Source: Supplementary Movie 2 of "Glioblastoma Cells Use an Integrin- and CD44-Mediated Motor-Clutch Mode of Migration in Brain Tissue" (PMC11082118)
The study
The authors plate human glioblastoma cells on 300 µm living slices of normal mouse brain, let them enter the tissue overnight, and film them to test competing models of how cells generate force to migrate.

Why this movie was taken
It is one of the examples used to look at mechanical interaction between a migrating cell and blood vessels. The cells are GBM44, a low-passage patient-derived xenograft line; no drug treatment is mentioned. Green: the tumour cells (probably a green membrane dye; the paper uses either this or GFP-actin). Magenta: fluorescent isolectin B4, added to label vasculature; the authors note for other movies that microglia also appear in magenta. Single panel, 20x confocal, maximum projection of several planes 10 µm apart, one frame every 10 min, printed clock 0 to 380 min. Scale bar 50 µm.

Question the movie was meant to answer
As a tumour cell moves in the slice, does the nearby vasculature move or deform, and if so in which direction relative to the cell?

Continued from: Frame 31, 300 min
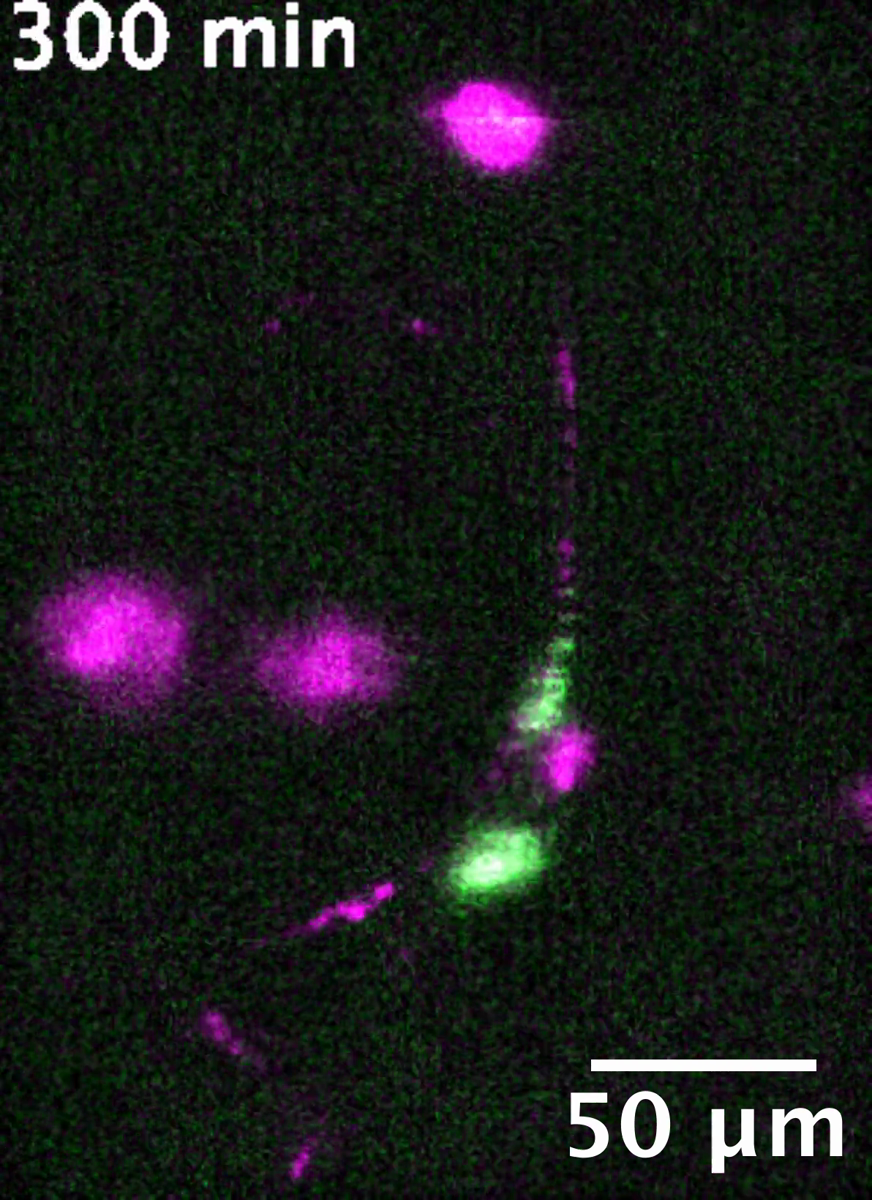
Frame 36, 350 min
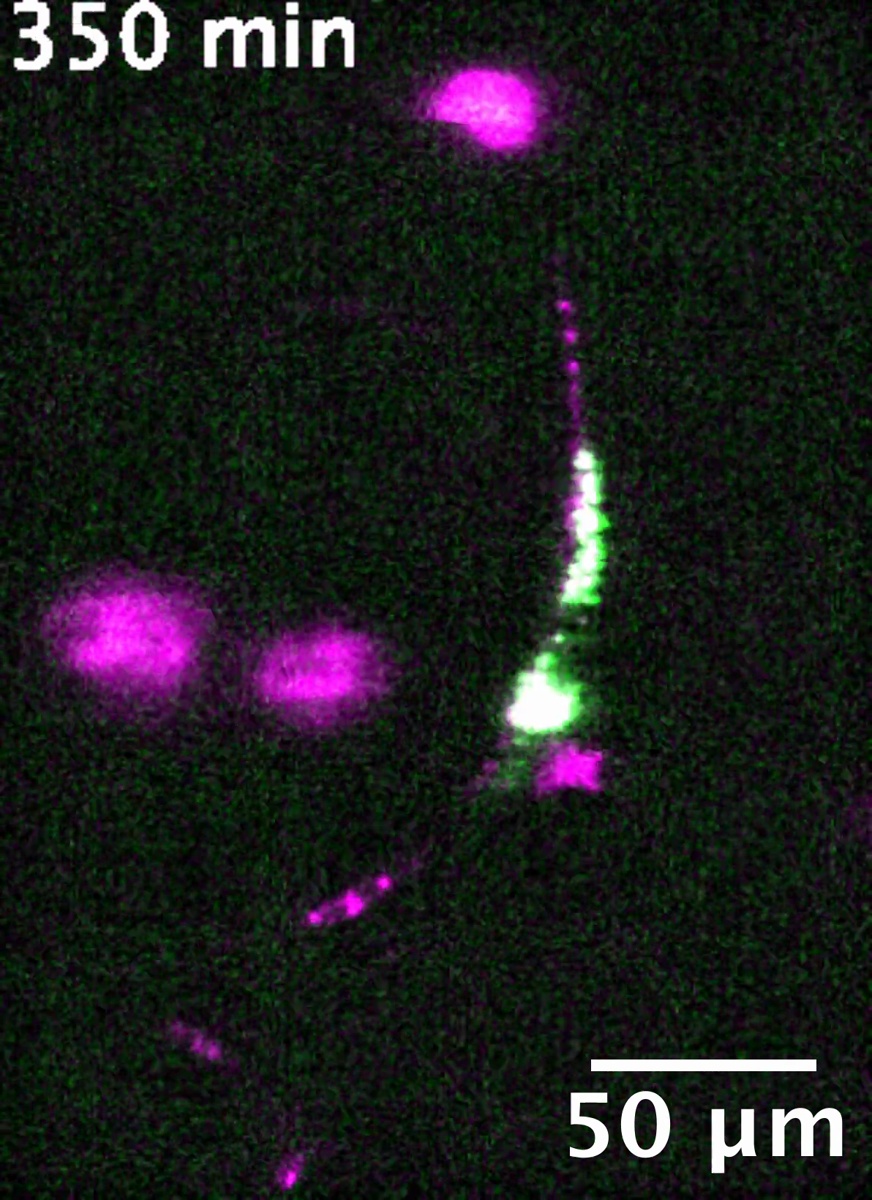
The tumour cell now crawls in an extend-then-haul rhythm, covering about 40 µm without the long stalls seen earlier. Its front extends fairly steadily into a long process along the capillary, while its rear body, probably carrying the nucleus, jumps roughly 20 µm by 310 min, pauses beside the middle isolectin-positive body to 330 min, then moves up past it. Only faint dye trails back along the strand at 350 min, so the rear grip is probably weak.

The capillary response is mixed. Its brightest patch appears to move several µm toward the cell by 320 to 330 min, then roughly 10 µm away, although its breaking into spots makes this tracking uncertain. The inward phase fits renewed pulling; the outward phase could be grip slippage and recoil, or pushing by the advancing front. The middle body shifts only a few µm backward, so the cell passes it without carrying it along. Its angular outline now favours a microglial cell. The uppermost body's 4 µm shift limits conclusions from small displacements.

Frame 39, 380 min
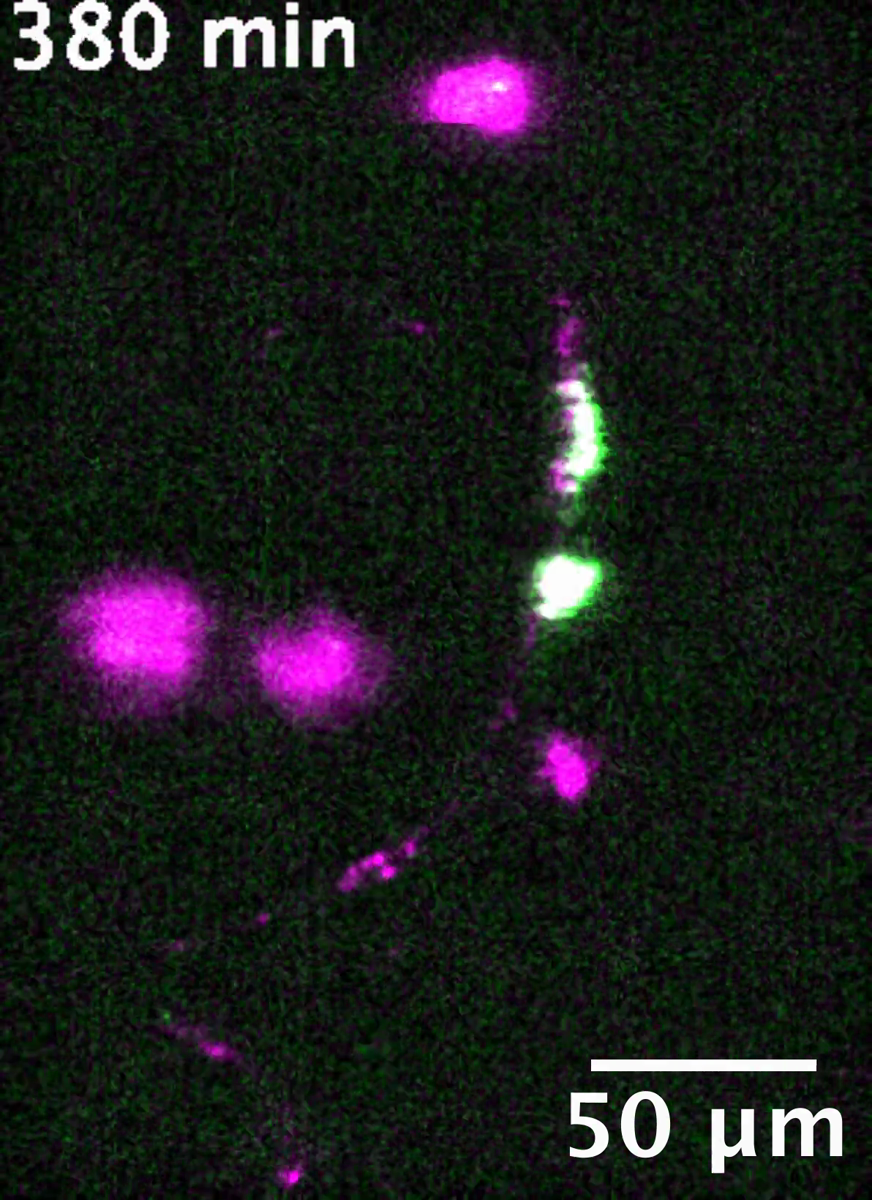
The tumour cell ends in the haul phase, closing up on its own front. Its rear body, probably carrying the nucleus, speeds up from about 5 to 12 µm per 10 min and gains roughly 27 µm, while the leading tip gains about 17 µm and the front lobe shortens. Actomyosin contraction between them is the likeliest motor. The last dye trailing behind has gone by 370 min, so any remaining rear grip is too fine to see.

The capillary is probably drawn inward from both sides. Its spotted stretch behind the cell slides about 10 µm after it, mostly by 370 min, while the middle microglia-like body barely moves and the lower segments shift only 2 to 3 µm, so drift cannot explain it. Spots ahead seem to move several µm back toward the cell, though their changing pattern makes this uncertain. This again favours pulling with intermittent recoil over sustained pushing, although one untreated cell cannot identify the motor.

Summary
A glioblastoma cell invades along what is probably a capillary, gripping it through adherent protrusions and probably shortening them with actomyosin. From 0 to 100 min the cell advances little while isolectin-positive segments converge on it and the capillary arc slides inward and straightens. From 100 to 130 min, as the capillary yields less, the cell moves itself forward. It then alternates front extension with rear hauling until 230 min, held by attachments behind it. The last visible tail is lost by 250 min. The cell then starts its fastest run within 10 min, advancing about 45 µm by 300 min, while capillary patches ahead and the segment behind move away from it, as expected for elastic recoil. By 380 min it has passed the middle microglia-like body and travelled about 130 µm in total, mostly after 230 min. Weak rear grip probably favours travel; strong opposing grips favour deforming the surroundings. That rule is inferred from one cell.

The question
Yes: the nearby vasculature moves, and for most of the first 250 min it moves toward the cell. This is clearest at 0 to 100 min, when segments converge from different sides and the arc flattens. It continues in smaller steps, so that far patches have slid roughly 60 µm by about 260 min. Bodies farther away move less early on, so drift is an unlikely explanation for that phase. Outward motion at 270 to 290 min fits recoil after grip is lost. From 310 to 350 min the response is mixed, and at 350 to 380 min the strand behind follows the cell. The movie therefore answers direction clearly for the early phase and partly overall. It favours pulling over sustained pushing, but cannot identify the motor, and changing depth and local tissue shear limit later tracking.

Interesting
First, the capillary slides lengthwise, its patches passing nearly stationary bodies. Its line is only about 2 to 3 µm wide, at the low end of brain capillary lumens (2 to 5 µm; PMC10503221), so it may be collapsed, cut, or a regressing remnant of the kind called a string vessel (PMC8553622). Slice preparation could thus exaggerate the deformation. The sliding is fairly certain, the cause unknown. CD31 and collagen IV staining, with photobleached marks on intact and cut vessels, would test this.

Second, the strand exposed behind the cell at 300 and 380 min is brighter and more beaded than the original faint line. Human cells generally lack the α-galactose that isolectin B4 binds, so this is probably mouse material: a crumpled vessel, perhaps the thick segment drawn in earlier, exposed matrix or debris. Confidence is low, because focus also changes. Three-dimensional imaging and laminin staining would help.

Third, the run begins within about 10 min of the tail disappearing. Rear release may be the limiting step. Confidence is moderate for the timing, low for the cause. Laser cutting of tails, a nuclear label and myosin II inhibition would test it.

